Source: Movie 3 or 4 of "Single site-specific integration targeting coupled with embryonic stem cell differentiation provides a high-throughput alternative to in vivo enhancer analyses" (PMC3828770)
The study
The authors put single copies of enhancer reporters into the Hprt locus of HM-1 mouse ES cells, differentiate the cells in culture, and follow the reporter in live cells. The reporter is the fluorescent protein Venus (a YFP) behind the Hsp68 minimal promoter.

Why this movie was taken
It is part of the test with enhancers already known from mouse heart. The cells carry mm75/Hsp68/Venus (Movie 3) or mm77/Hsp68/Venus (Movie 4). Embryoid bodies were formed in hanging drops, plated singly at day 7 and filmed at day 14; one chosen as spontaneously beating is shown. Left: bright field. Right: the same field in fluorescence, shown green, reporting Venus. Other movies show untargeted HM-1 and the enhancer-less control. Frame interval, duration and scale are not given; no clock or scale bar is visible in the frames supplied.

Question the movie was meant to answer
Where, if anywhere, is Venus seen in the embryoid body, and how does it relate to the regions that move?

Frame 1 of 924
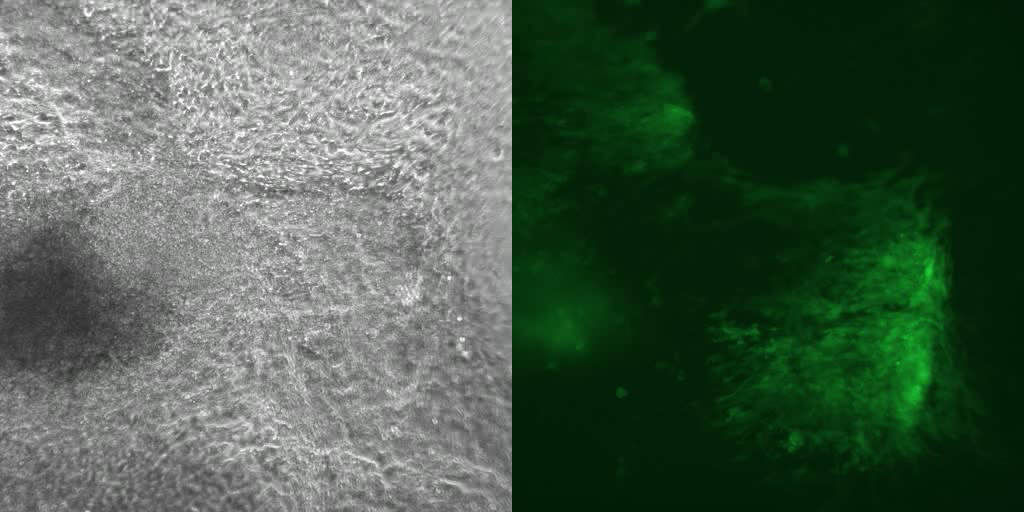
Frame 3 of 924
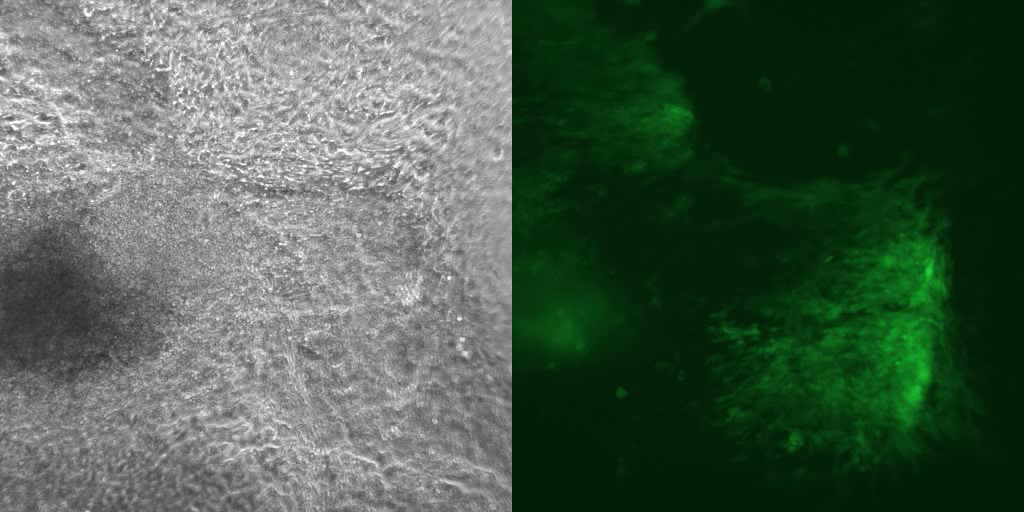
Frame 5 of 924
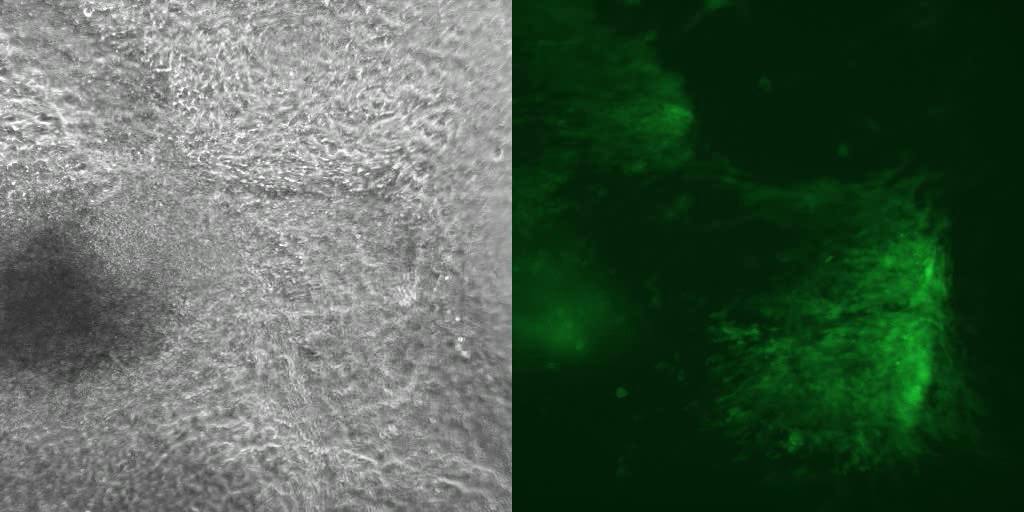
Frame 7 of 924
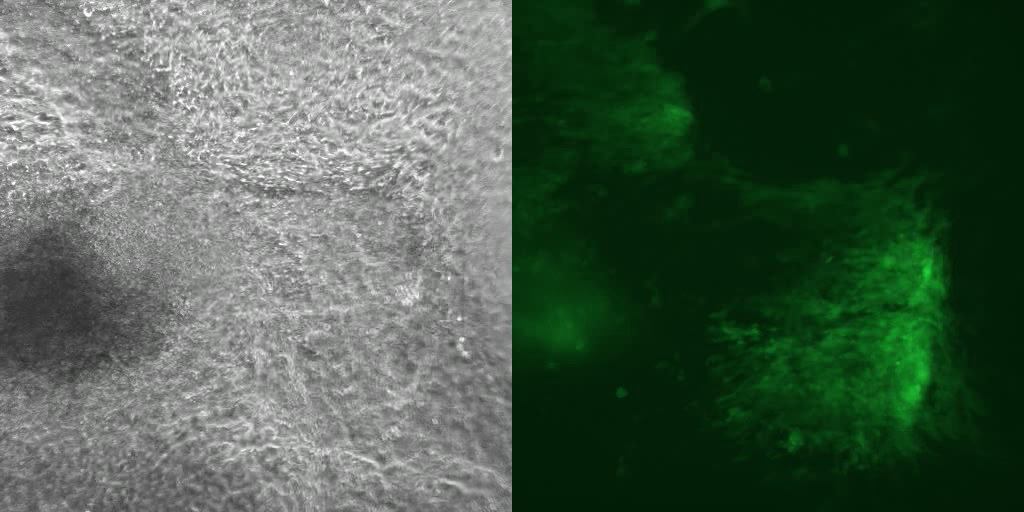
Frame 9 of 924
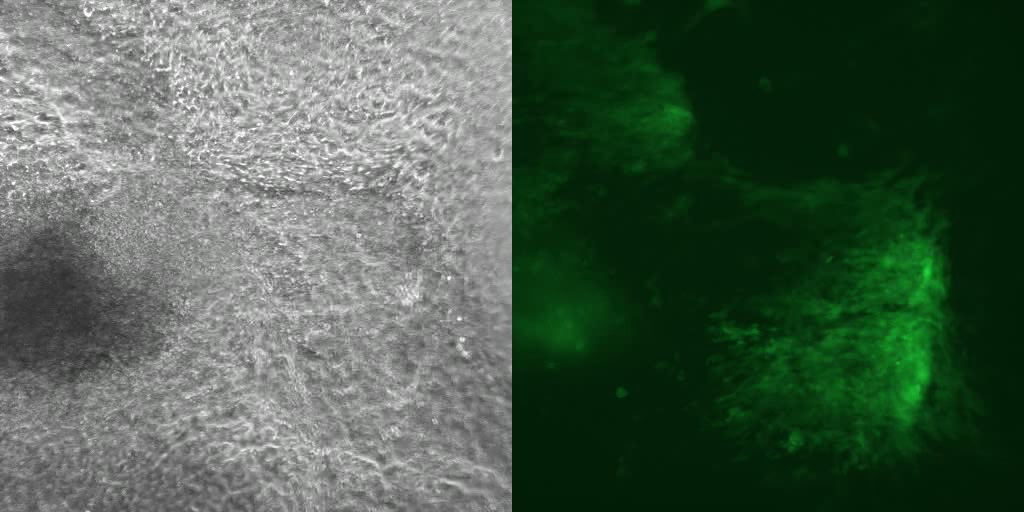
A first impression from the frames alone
Two separate Venus patches keep the same beat rate, and the weaker patch leads by a fixed delay. Seen: the edge of the weaker patch pulls away while the cluster in the large patch is at rest (frames 39, 47, 125, 441). The composite of many beats puts its lead at about an eighth of a cycle, at one shared rate for about 108 beats. Known: coupled cardiomyocytes share a rate and the earlier-firing site leads, whereas uncoupled foci usually drift apart. Inference: the patches are joined by a conducting path or driven by a third site. An eighth of a cycle is long for such a short separation, so conduction may be slow or indirect, or force may develop at different speeds after near-simultaneous excitation. The weaker patch runs out of the field, so the true pacemaker may not be in view.

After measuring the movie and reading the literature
One heart-cell patch beats just before its neighbour
In one beating clump of mouse stem-cell-derived tissue, a dim glowing patch appears to contract about an eighth of a beat before a brighter patch over about 100 beats; a faint glowing strand joins the two, so they are most simply parts of one coupled sheet of heart muscle, although electrical signals were not recorded.

Heart muscle grown from ES cells usually couples into a sheet that beats as one, the earliest site setting the pace. Do two Venus patches in this one embryoid body behave that way? No electrical recording, cut or blocker exists, so any cause is untested.

The locking is real. Without repeated images (each lasts three file frames), 308 remain, about 2.84 per beat. In bright field both patches beat at 0.352 cycles per image and complete 101.0 cycles without slipping. Their rates also wander together (r = 0.96), but uneven frame timing could cause that. The weak patch's edge moves 0.11 of a beat before the large patch (95% 0.08-0.13) and its interior 0.14 before. The lead holds in 20 of 20 short windows, though in 17 of 20 with a wider filter that reaches the second harmonic. The fluorescence panel drifts 2.7 beats against bright field, so it is a separate pass; there the lead holds in 20 of 20 windows but is smaller, 27 rather than 48 degrees.

Order needs care. The delay is a third of an image, so the four cited frames show only that the patches are out of phase, and sampling is coarse enough for aliasing to reverse the order. Muscle shortens faster than it relaxes, and 50 of 51 moving blocks do so with time as read; against this, the weak edge in fluorescence has the opposite shape, and the Hsp68 movie has the expected one in only 3 of 7 blocks.

The patches are not separate. A dim Venus strand joins them, plain in Fig. 1B, which identifies the field as mm75. A Venus-positive bridge makes shared pacing unsurprising. Whether it conducts is not shown: its tissue moves last, is first pulled the other way in three of four cited frames, and gives no fluorescence beat signal.

The claim that the delay is long for the distance fails: there is no scale or clock, and mouse ES-cardiomyocyte strands are slow anyway (5.5 cm/s). The pacemaker may lie up and left, perhaps out of view (inference). A third driver, unequal contraction latency and mechanical entrainment stay open.

Phase offsets at one rate appear in 2 of 3 other movies, including untargeted HM-1, so they are not tied to mm75. I found no beat timing in the paper. Delayed 1:1 locking is published for paired chick heart fragments. This is a sound but ordinary observation in one specimen.

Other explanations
(The first overlaps the best explanation.) (1) Third site out of view drives both. For: the weak patch runs out of field and its interior leads its edge. Against: nothing excludes it. 0.3. (2) Near-simultaneous excitation with different contraction latency. For: only motion is measured, the weak twitch is shorter, and the lead shrinks to 27 deg in fluorescence. Against: half-rise onsets differ, and there is a gradient within the weak patch. 0.15. (3) Mechanical entrainment. For: tissue between is pulled; motion can help synchronise heart fragments (PMC7552607). Against: untestable here. 0.07. (4) Aliasing reverses the order. For: about 2.84 images per beat; weak edge fluorescence waveform has reversed asymmetry. Against: fall longer than rise in 50 of 51 bright-field blocks; same in 50 of 51 in mm77, which has about 5.8 images per beat, and 44 of 51 in HM-1, but only 3 of 7 in Hsp68. 0.08. (5) Uncoupled foci at equal rates by chance. Against: no slip in 101 cycles. 0.03. (6) Repeated frames, compression or cross-panel comparison. Against: duplicates removed, each panel measured alone. 0.02.

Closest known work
Nearest: PMC7552607 (opened): attached chick heart fragments filmed at 30 Hz reach 1:1 synchrony; nearly 80% of atrium-atrium and atrium-ventricle pairs beat with a delay above 33 ms. Same: two beating masses, one rate, one leads. Differs: chick tissue, real clock, pairs assembled by the authors. Left as new: only that it occurs between two mm75-Venus areas of one mouse embryoid body. PMC3123623 (opened): cardiomyocytes linked through one fibroblast stay locked with 0.7-6 ms delays; single-cell chip, electrical recording. PMC4585316 (opened): pure mouse ES-cardiomyocyte strands conduct slowly (5.5 cm/s) and heterogeneously; paced strands. PMC4710702 (opened): regional Ca synchrony in human iPS clusters; no two-patch lead in passages read. PMC8633008 (opened): video kinematics of beating areas in mouse EBs; no phase between areas in passages read.

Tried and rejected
First script ran out of memory. Fluorescence block displacement was too compressed; replaced by regional components after removing the 8-image keyframe rhythm. Strand fluorescence peaks at 0.1221, which I take for the compression rhythm, so conduction along it could not be timed. Image-succession test for lead was uninformative. Wider band (0.06) cut the lead from 20 to 17 of 20 windows. Shared rate wander dropped as proof of coupling, since uneven frame timing would mimic it. Velocity not computed: no scale or clock. Searches for propagation between areas of plated mouse EBs gave no direct match.

